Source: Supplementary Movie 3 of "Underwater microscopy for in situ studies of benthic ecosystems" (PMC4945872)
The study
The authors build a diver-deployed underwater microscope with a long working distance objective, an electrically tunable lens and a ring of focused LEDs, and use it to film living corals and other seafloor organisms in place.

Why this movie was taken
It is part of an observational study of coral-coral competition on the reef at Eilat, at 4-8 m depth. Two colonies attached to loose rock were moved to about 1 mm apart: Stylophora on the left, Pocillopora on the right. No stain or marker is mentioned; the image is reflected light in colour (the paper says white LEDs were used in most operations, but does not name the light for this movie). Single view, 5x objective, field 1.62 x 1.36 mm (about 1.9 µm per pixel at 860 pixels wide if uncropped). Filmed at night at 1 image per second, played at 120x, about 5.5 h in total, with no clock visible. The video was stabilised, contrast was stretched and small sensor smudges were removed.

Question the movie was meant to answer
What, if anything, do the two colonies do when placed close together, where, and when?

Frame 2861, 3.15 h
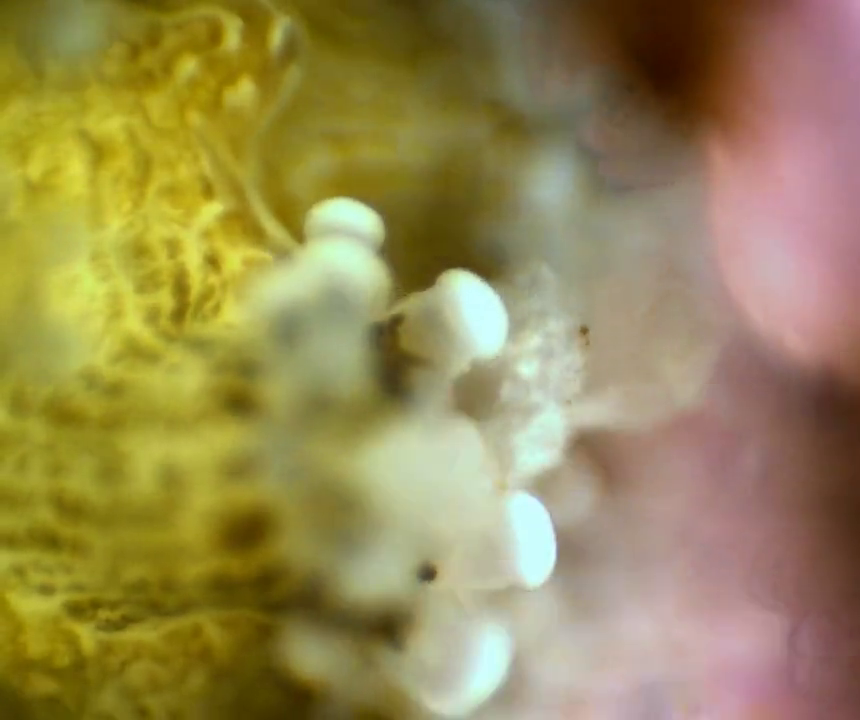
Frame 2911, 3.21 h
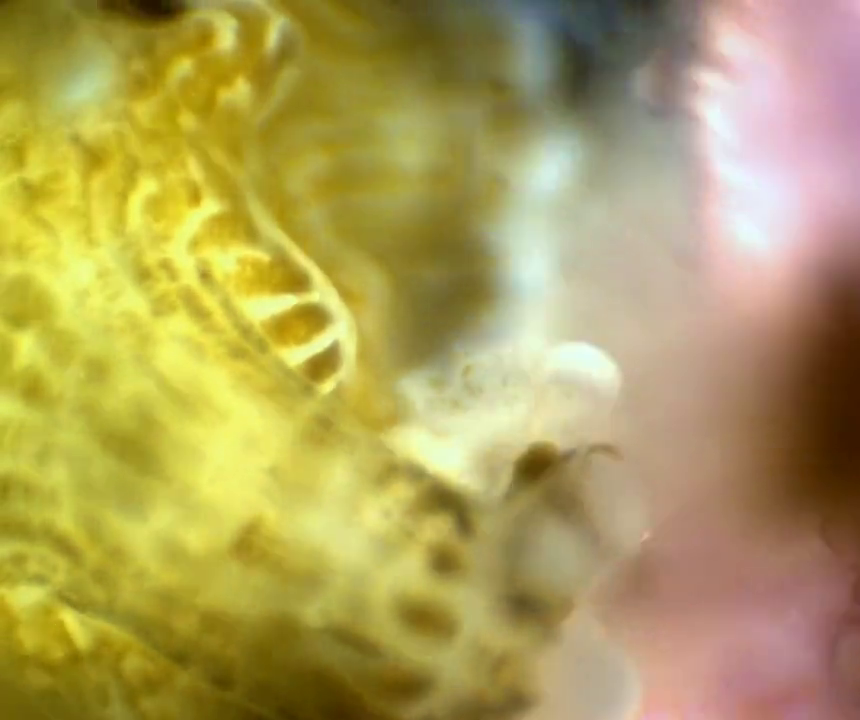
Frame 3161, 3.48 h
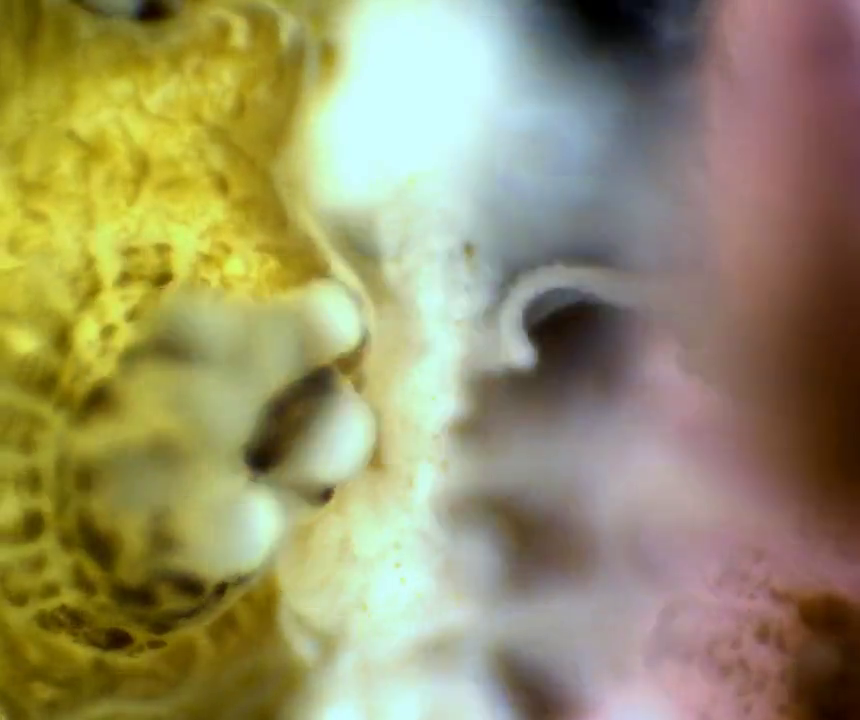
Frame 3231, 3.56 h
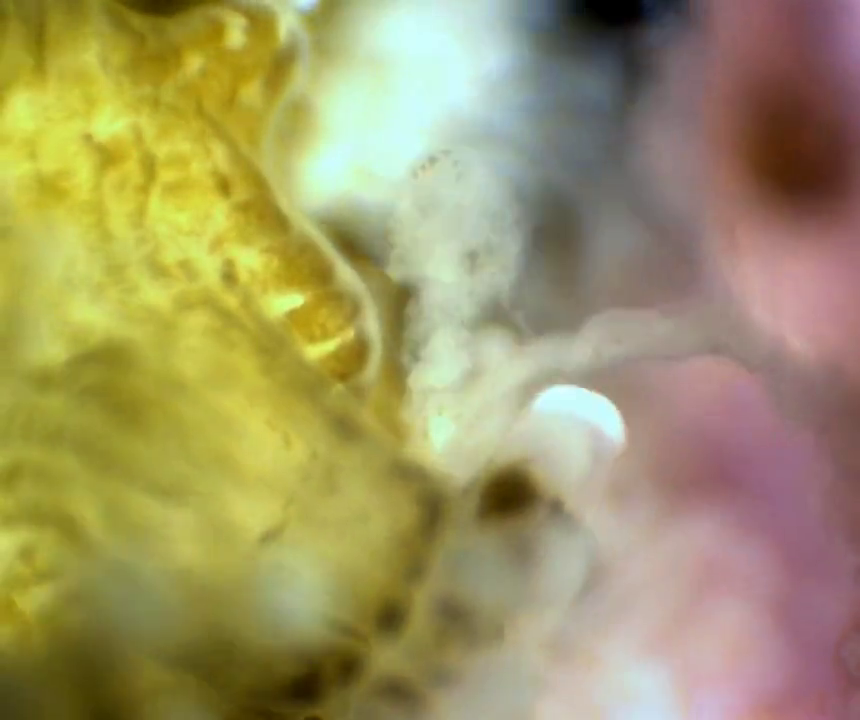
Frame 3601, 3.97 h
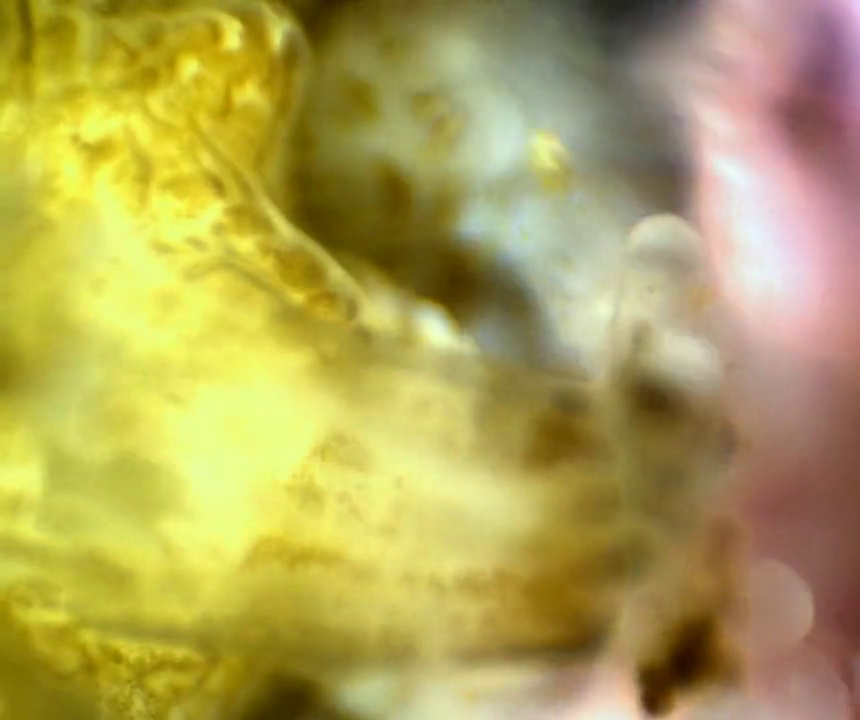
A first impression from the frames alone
Near-simultaneous appearance of extruded material at two sites within about a minute of a recoil. Seen: at 3.46 h the gap holds a compact pale clump and a second polyp's tentacles. At 3.48 h the main polyp is drawn down, a granular band runs along most of the visible margin, a very bright mass fills the gap beside the deeper tissue, and a hooked cord is visible. Inference: contraction may pressurise the shared gastrovascular space and expel filaments and mucus from more than one polyp at once, so recoil could be the discharge stroke rather than only a retreat. This is stronger than the general link between recoil and exposed cords, because the upper mass lies where the main column was not covering the view at 3.46 h. Alternatives: a focus or exposure change, or material swept in by water or by the withdrawing tentacles.

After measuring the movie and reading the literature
White mass appears before coral polyp pulls back
In one episode a coral polyp pulled back from its rival after a bright patch beside a second polyp had already begun to grow, and 13 other pull-backs had no such patch, so the movie does not show that pulling back squirts material from two polyps.

The test that would decide this, stepping through the recoil at full rate, could not be run: the decoded movie gives one image per 36 s. What follows is order at that resolution, from one episode.

The first reader saw a Stylophora polyp facing Pocillopora recoil at 3.48 h, with pale material then at two sites: a granular band along the margin and a very bright mass beside a deeper polyp. They proposed that contraction expelled it from more than one polyp.

The upper mass is real. Its pale fraction was at most 0.12 from frame 2881 to 3133, then 0.18 at 3142, 0.35 at 3151 and 0.73 at 3160; nothing before 3142 exceeds 0.23. Fixed tissue keeps its brightness and sharpness from 3151 to 3160, although at 3142 a pale object covers that control patch. The main polyp is still out at 3142 and 3151 and drops clearly only between 3151 and 3160, when white lobes are already visible beside the deeper polyp. So the mass began before the visible recoil but grew most during it; a slow start of contraction before 3151 cannot be excluded.

Much of the rest is old material. The granular band and its brown speck are present at 3.38-3.42 h, and the speck is carried about 145 µm in the recoil sample. A cord to the Pocillopora side precedes the recoil, so the hooked cord may not be Stylophora's.

Other recoils argue against a two-site discharge as a rule: 0 of 13 show the upper surge (mean rise 0.016, p = 0.11). Some results lean the other way. Gap whiteness rises at those 13 recoils, which uncovering could also produce. At 3160 the lower gap is brighter than when uncovered minutes earlier, so the main polyp may have added material. Upper yellow tissue also changes with recoils, for unknown reasons.

My reading, about 60%: the deeper polyp withdrew with pale material beside it, then the main polyp recoiled, uncovering and dragging a clump already there. Source, identity and cause are untested. Four other movies give no matched case.

The source paper names filament emission in these movies; the passages and figures I read describe no such event. The nearest opened paper describes anemones ejecting acontia as they contract; Pocillopora also spews mucus with contraction. What is left is a single staggered episode.

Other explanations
A. Contraction pressurises a shared cavity and expels material from two polyps (first reader). Test needed: full-rate order, mouth view, muscle block; none possible. For: largest rise and lower-gap excess in the recoil interval; contraction-linked expulsion known in relatives. Against: upper mass visible beforehand; band pre-exists; 0 of 13 other recoils show the upper surge (mean rise 0.016, circular-shift p = 0.11); step changes uncorrelated (|r| at most 0.08, lags of ±4 samples). As a two-site discharge about 12%; a local release by the main polyp alone remains open.

B. The deeper polyp's event or its material triggers the main recoil. For: order. Against: one case; 13 recoils happen without it. About 10%, untestable here.

C. The mass is mainly bunched, out-of-focus white tentacle tips. For: tips are bright white, lobes at 3142. Against: cord-like wisps at 3223 and a coil at the site at 4492; the contracted main polyp's tips are not so bright. Sole cause about 10%; partial contribution likely.

D. Exposure or focus change. Against: controls steady at 3151-3160; the patch control is unusable at 3142. Under 3% as main cause; blur enlarges the mass.

E. Material from Pocillopora or swept in. For: hooked cord seems attached to the right side. About 5% as main cause; part contribution cannot be excluded.

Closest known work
Nearest opened: PMC5322752 (passages read): Exaiptasia ejects acontia while contracting its column; positive gastrovascular pressure is hypothesised. Same: contraction as discharge stroke. Differs: solitary anemone, probed, body-wall pores.
PMC6462045 (passages read): in daytime, Pocillopora polyps under bacterial challenge expand and contract and spew mucus; no spewing at night. Differs: mucus, no competitor.
PMC10700329 (passages read): Caryophyllia under sediment extrudes filaments; no timing against contraction.
PMC4945872 (source, passages read): filament emission in these movies.
PMC9723675: search listing only, not opened.
Left as new: only one staggered episode at two neighbouring polyps, with cause unknown.

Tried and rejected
1) Event-triggered average over 14 main-column drops. Upper white: all +0.056 (p 0.004), without the 3151 event +0.016 (p 0.11): one event drives it. Upper blue brightness: +11.1 (p 0.009), without it +3.4 (p 0.21).
2) Against my reading: without that event, middle-gap white still rises (+0.061, p 0.009) and whole-gap white rises (+0.108, p<0.002). The withdrawing column uncovers the gap, so this cannot separate expulsion from uncovering; it does show the method detects changes.
3) Also possibly against it: upper-region yellow falls at recoils (-0.107 without the event, lower than every shift). Shared movement of both polyps or overlap by the main column could cause this; unresolved.
4) Lagged step correlation, column against upper brightness: at most |r| 0.08.
5) Exposure and focus controls: steady at 3151-3160, patch unusable at 3142.
6) Not possible: full-rate ordering; tracking the deeper polyp; matched replicate movie.

